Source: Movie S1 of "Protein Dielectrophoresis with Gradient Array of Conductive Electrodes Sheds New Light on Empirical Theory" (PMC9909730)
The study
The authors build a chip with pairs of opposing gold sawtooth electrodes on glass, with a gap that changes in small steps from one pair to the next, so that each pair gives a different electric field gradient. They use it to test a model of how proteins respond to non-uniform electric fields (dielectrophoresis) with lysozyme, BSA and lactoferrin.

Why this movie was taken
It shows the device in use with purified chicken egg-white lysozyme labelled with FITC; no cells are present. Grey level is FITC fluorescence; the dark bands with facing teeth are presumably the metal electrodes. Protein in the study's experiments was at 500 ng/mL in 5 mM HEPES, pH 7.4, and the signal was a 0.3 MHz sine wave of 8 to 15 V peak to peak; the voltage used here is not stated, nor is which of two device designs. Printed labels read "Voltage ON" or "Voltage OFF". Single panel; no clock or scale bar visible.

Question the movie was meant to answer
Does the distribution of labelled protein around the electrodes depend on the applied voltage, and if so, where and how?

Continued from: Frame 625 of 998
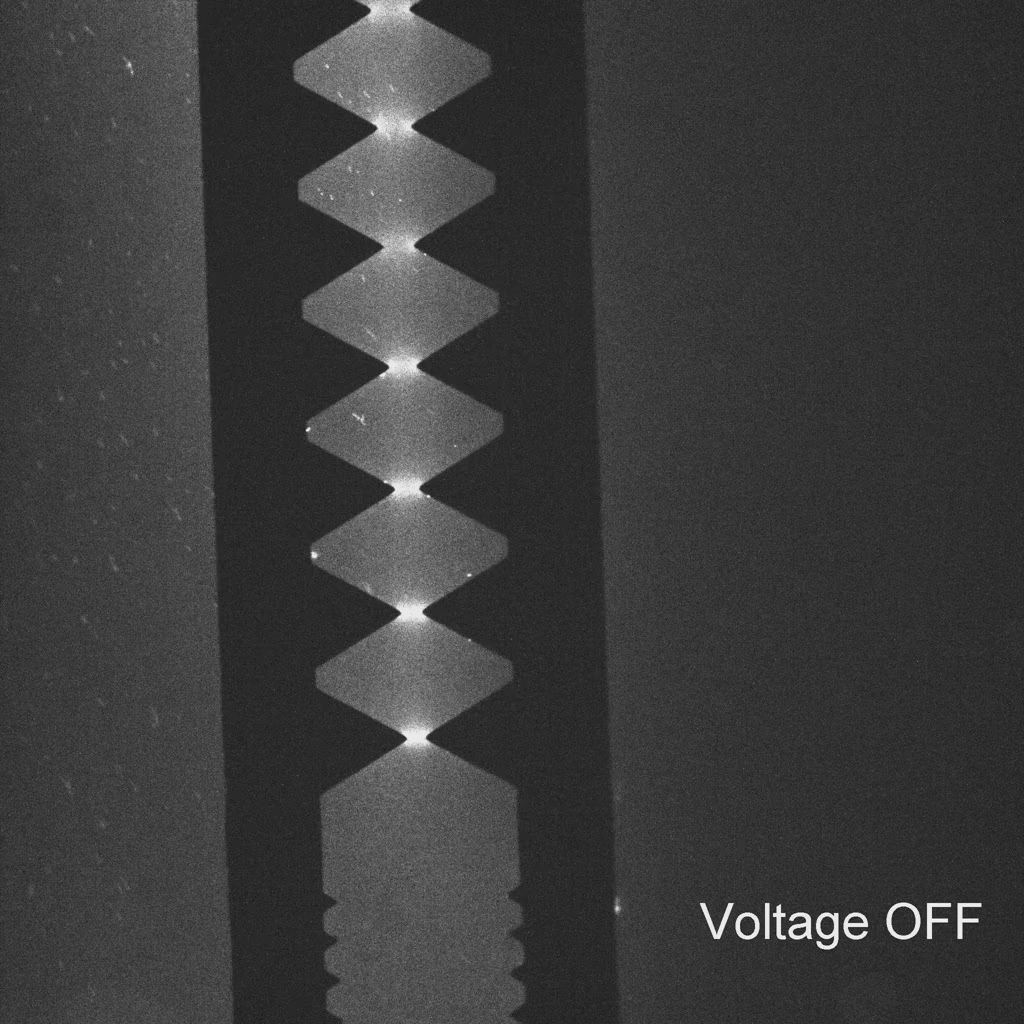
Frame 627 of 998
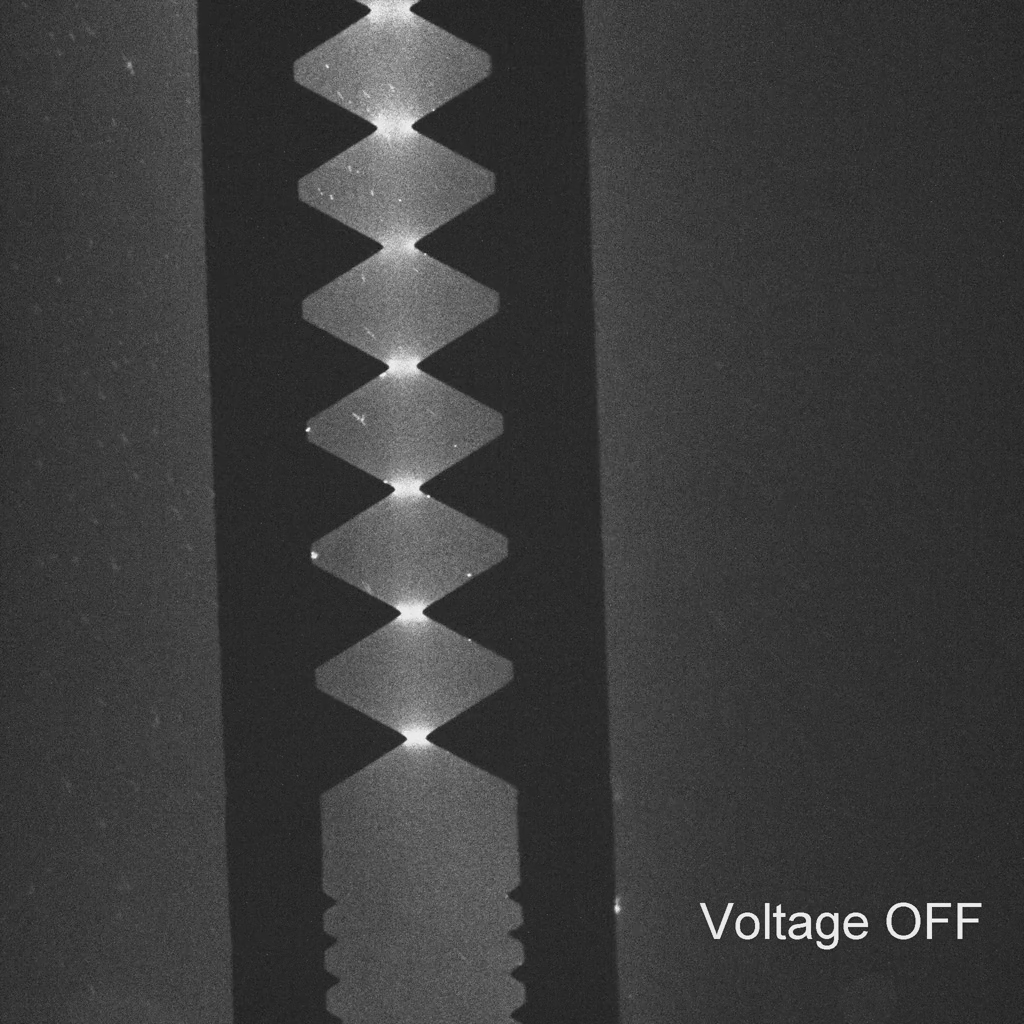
Lysozyme shows no clear dispersal over these two frames. With the voltage labelled off, the wide gaps and the upper haze between tips brighten by about a tenth while the tight gaps stay level, but no inward pull should be acting, so fresh gathering is unlikely. The change is graded across the chip: fluid beyond one electrode dims by about a quarter and its adsorbed aggregates blur in place, while fluid beyond the other brightens by a similar amount or more. The optical shift of the last note is still finishing.

The interval is too short to distinguish slowly diffusing protein from protein stuck to metal or glass, because the build-up itself took tens of frames. The enrichment keeps its field-on pattern, with compact cores in the tight gaps and a softer glow in the wide ones, so the lysozyme gathered earlier has not yet mixed back into the surrounding solution. The particles at the recesses and middle tips remain in place, as expected for adhesion.

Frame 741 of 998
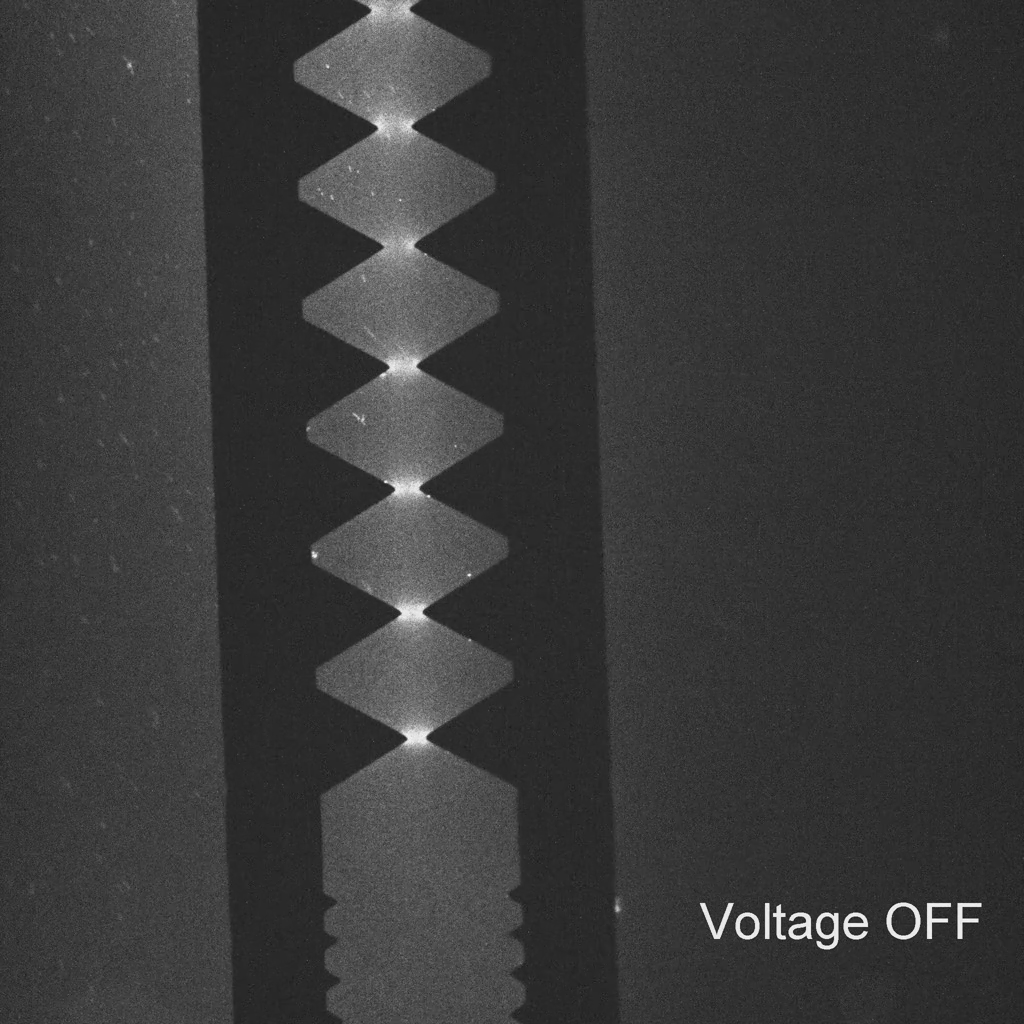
Lysozyme leaves the tips slowly at most, and most of the enrichment outlasts more than a hundred frames labelled "Voltage OFF". FITC signal in the wider gaps and midline haze ends about a fifth lower, but the tooth-free stretch, where nothing had gathered, has also lost about an eighth and the optical state has shifted. Compared in matching optical states, the wide gaps lose only a few percent relative to that stretch, and the tight ones keep intense cores. Most of the dimming is therefore general, probably bleaching of FITC.

With no inward pull, freely diffusing lysozyme should disperse about as quickly as it gathered. Such persistence makes a retained fraction likely, perhaps adsorbed to glass or metal, or clustered into slower assemblies; positively charged lysozyme is known to bind negatively charged silica (PMC4654746). This revises the earlier view of mainly a dissolved cloud.

A faint, defocused particle, probably a suspended aggregate, wanders beyond one electrode without steady direction, giving no sign of strong flow there. The first recess particle and those beside the middle tips stay attached, but the second recess particle shrinks and fades between about frames 680 and 740, perhaps breaking up or slipping over the metal.

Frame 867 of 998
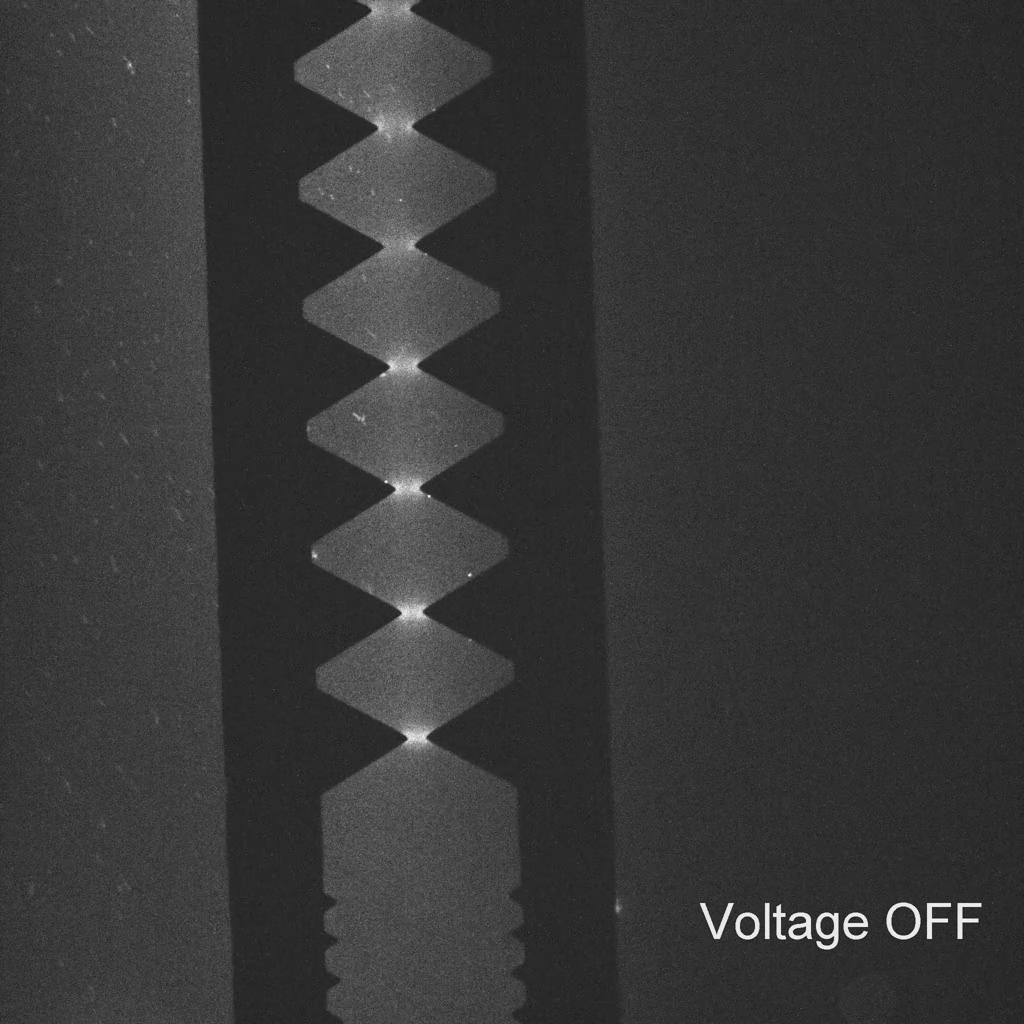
Lysozyme is probably dispersing from the tips, but very slowly. FITC signal in the wide gaps and midline haze falls by about a quarter, while the tooth-free stretch, which never gathered protein, falls by nearly a fifth. Most of the visible decline is therefore shared by all the fluid and is best explained by bleaching, with a drift in optical state adding to it. The small extra loss at the wide gaps is what outward diffusion from a concentrated cloud would produce, and with the voltage on these gaps had instead held or gained relative to that stretch. The tight gaps dim too but keep compact cores, and part of their early loss was hidden by saturation.

Even this extra loss is far slower than the build-up, so slow release from glass, metal or protein clusters probably sets the pace, rather than free diffusion. Faster bleaching of protein that is stuck and not renewed could also mimic it.

The particles at the first recess and the outer edge fade in place, more than some others do, so local defocus as well as bleaching is acting. Those beside the middle tips stay attached.

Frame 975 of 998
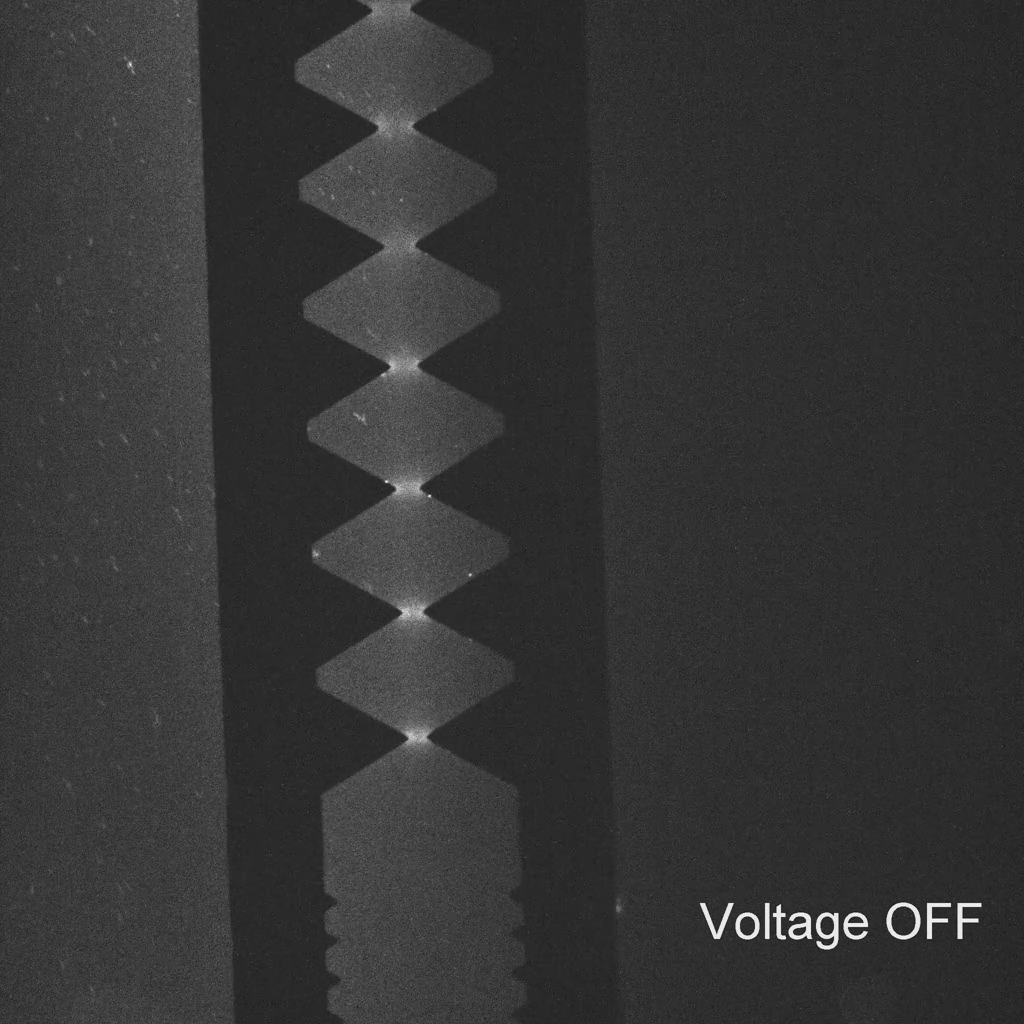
Lysozyme shows little selective loss from the tips here. FITC signal in the gaps and midline haze falls by roughly a quarter to a third, but the tooth-free stretch also loses about a quarter, although nothing had gathered there. The decline is gradual and shared by all the fluid, so it is mainly bleaching together with a drift toward poorer detection. The outer flank stays nearly level only because the optical state favours that side, while the opposite flank dims strongly. At most, the widest gaps lose slightly more than their surroundings, as slow outward diffusion would produce.

The tight gaps now dim visibly too, having fallen out of saturation, but only in proportion to the tooth-free stretch. This neither shows nor excludes release. The pattern set under the field, with compact cores in the tight gaps and soft glow in the wide ones, is still present, which favours lysozyme held on glass, metal or in slow clusters over a freely diffusing cloud. The remaining recess particle stays faint and the middle-tip particles stay put, consistent with adhesion.

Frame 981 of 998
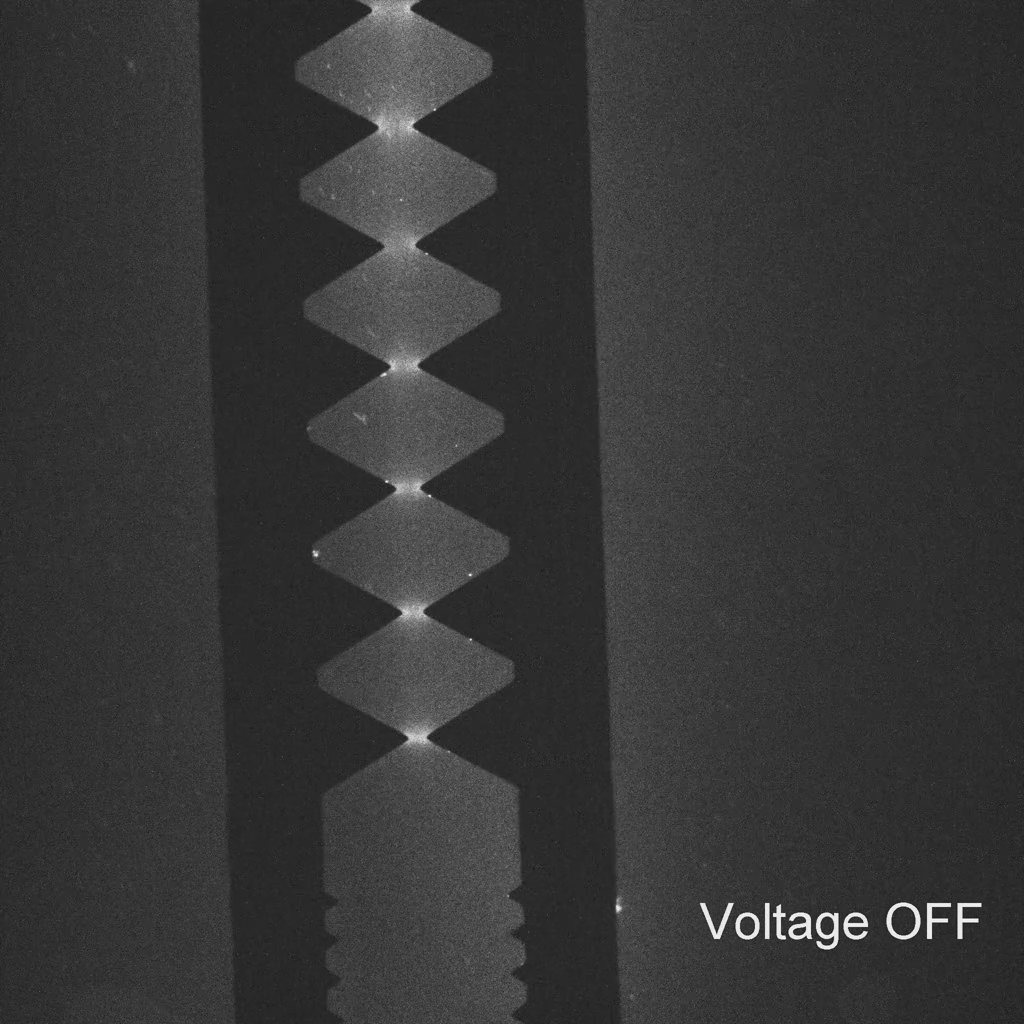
Much of the lysozyme gathered under the field is still around the tips, and it shows no real gain or loss over these six frames. FITC signal falls abruptly by about a third everywhere between the electrodes, then rebounds above its earlier level in the wide gaps, the midline haze and most of the spaces between teeth. With the voltage labelled off, renewed inward pull is not expected. One outer flank dims and its attached aggregates vanish in place while the other flank brightens, so this is the optical switch again, probably a focal plane or illumination band shifting across a slightly tilted chip.

The rebound shows that part of the preceding gradual dimming was lost detection rather than lost protein. The recess and outer-edge particles also brighten again, which points to defocus as a main cause of their earlier fading.

The midline haze persists far longer than the original build-up took, still suggesting lysozyme retained on glass or in slow clusters. The middle-tip particles remain attached.

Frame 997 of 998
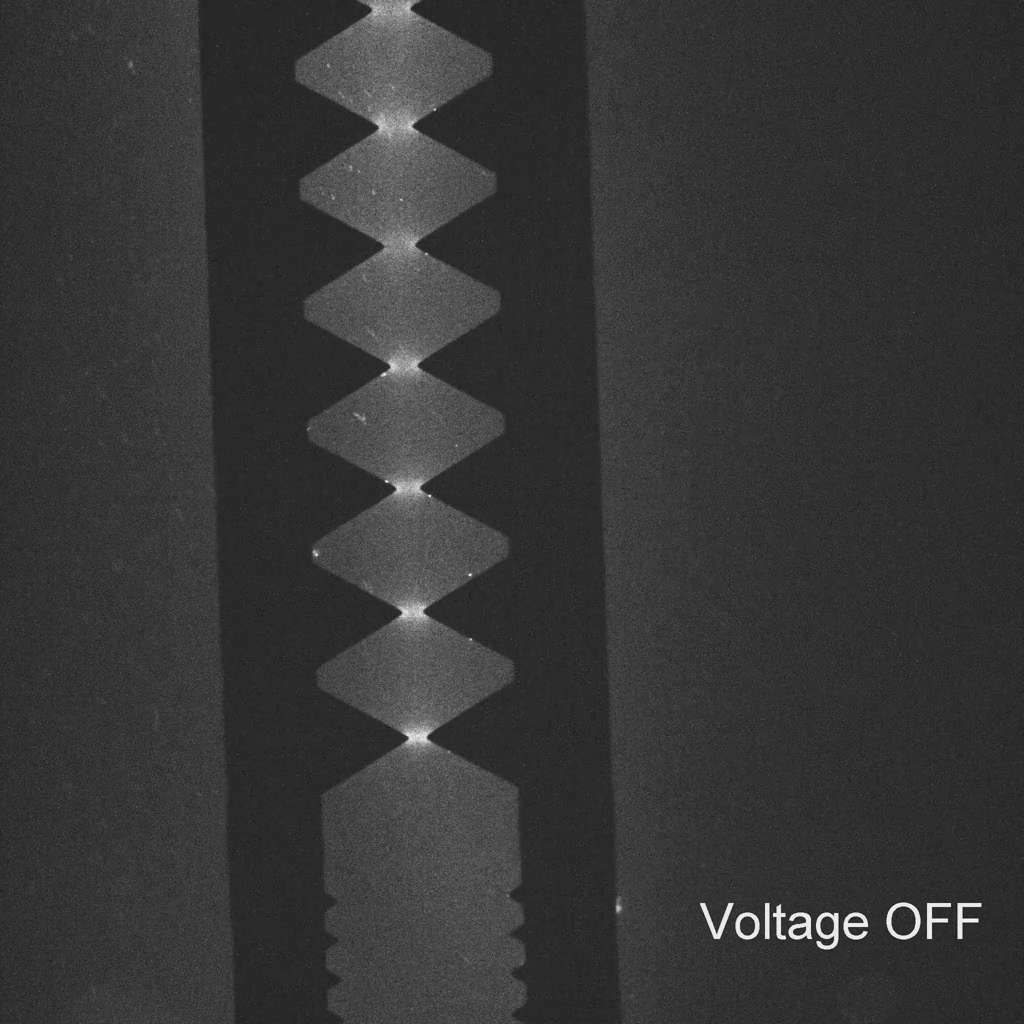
Lysozyme shows no further clear dispersal before the movie ends, and much of it remains around the tips long after the field was labelled off. FITC signal in the wide gaps stays nearly level, while the tight gaps and the tooth-free stretch brighten by a similar small amount. With no inward pull expected, that gain is optical: the outer flank that had brightened dims again, and aggregates stuck beyond the other electrode become clearer in place. The particles at the recess, middle tips and outer edge do not move, consistent with adhesion.

Overall, lysozyme gathered in every gap, first and most intensely in the narrowest, while the voltage was on, as positive dielectrophoresis opposed by diffusion predicts. Since then most of the dimming has been shared with fluid far from the tips, and the unsaturated wide gaps and haze have lost only about 5-15% relative to it. Field-driven flow is not excluded. The lingering pattern suggests retention on glass or in slow clusters, but with no clock, comparing release with build-up assumes an even frame rate. Repeated on-off cycles would separate reversible capture from adsorption.

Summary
Lysozyme is a small protein that diffusion constantly disperses. The 0.3 MHz field alternates too fast to carry its net charge anywhere, but a steep field gradient can pull on the polarised protein and its hydration water. FITC-lysozyme starts almost evenly spread (frame 1, "Voltage ON"). A slight excess appears by about frame 39, in the tightest gaps first, and is clear by frame 93, with compact foci in the tight gaps and a softer glow in the wide ones. By about frame 197 it fills every gap and extends along the midline between tips. The tightest gaps saturate by about frame 143. The wide gaps and haze keep gaining relative to the slowly fading tooth-free stretch, then come close to a balance of inward pull and escape between about frames 400 and 590.

The label changes at frame 601 without an abrupt response at the tips. The enrichment persists to frame 997. Brightness falls, but mostly everywhere at once, probably through bleaching. Abrupt focus or illumination shifts sweep sideways across the chip throughout, so single jumps are unreliable. Without a clock, times are frame numbers only.

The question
Partly. Lysozyme's distribution does change with the voltage labelled on: it concentrates between facing tips, sooner and more compactly in narrower gaps, while the broad tooth-free stretch and the small, widely separated teeth show no comparable build-up (frames 1, 93, 389). This location fits positive dielectrophoresis, the response consistently reported for proteins between metal electrodes (PMC8876334), although field-driven flow is not excluded.

The reverse test is weak. From frame 630 to 997 the tooth-free stretch loses about 29%, and the unsaturated wide gaps and midline haze lose only about 5-15% more. Late in the voltage-on period they had held level or gained slightly against the same stretch, so slow release is likely but small, and bleaching of protein that is not renewed could mimic it. With one on-off sequence, no field-free baseline and no stated voltage, the movie cannot show how the response scales with voltage or whether capture is fully reversible.

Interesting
Lysozyme leaves far more slowly than it gathers, assuming an even frame rate and a correct label. A fraction may adsorb to glass or metal (lysozyme binds negatively charged silica, PMC4654746), or form slow clusters. I am fairly confident of retention, but not of its cause. Repeated on-off cycles on passivated surfaces, with FRAP (bleaching a spot and timing its recovery) at the tips, would test it.

Lysozyme also forms a haze along the midline, well beyond the gaps, which persists after switch-off. It could reflect a broad dielectrophoretic trap, circulating flow followed by adsorption, or out-of-focus light from the tips. Confidence is low. Confocal sections, inert tracer beads and changes in buffer conductivity would separate these.

Bright particles, probably protein aggregates, settle beside tips (about frames 103, 320 and 373) as well as at recesses between teeth (frames 55 and 463). Most stay after switch-off, though the second recess particle fades between about frames 680 and 740. Aggregates may polarise differently from dissolved lysozyme, or simply stick by chance. Confidence is low, because few arrived and no approach was seen. Tracking many particles of known size, field on and off, in filtered and unfiltered protein would test this.

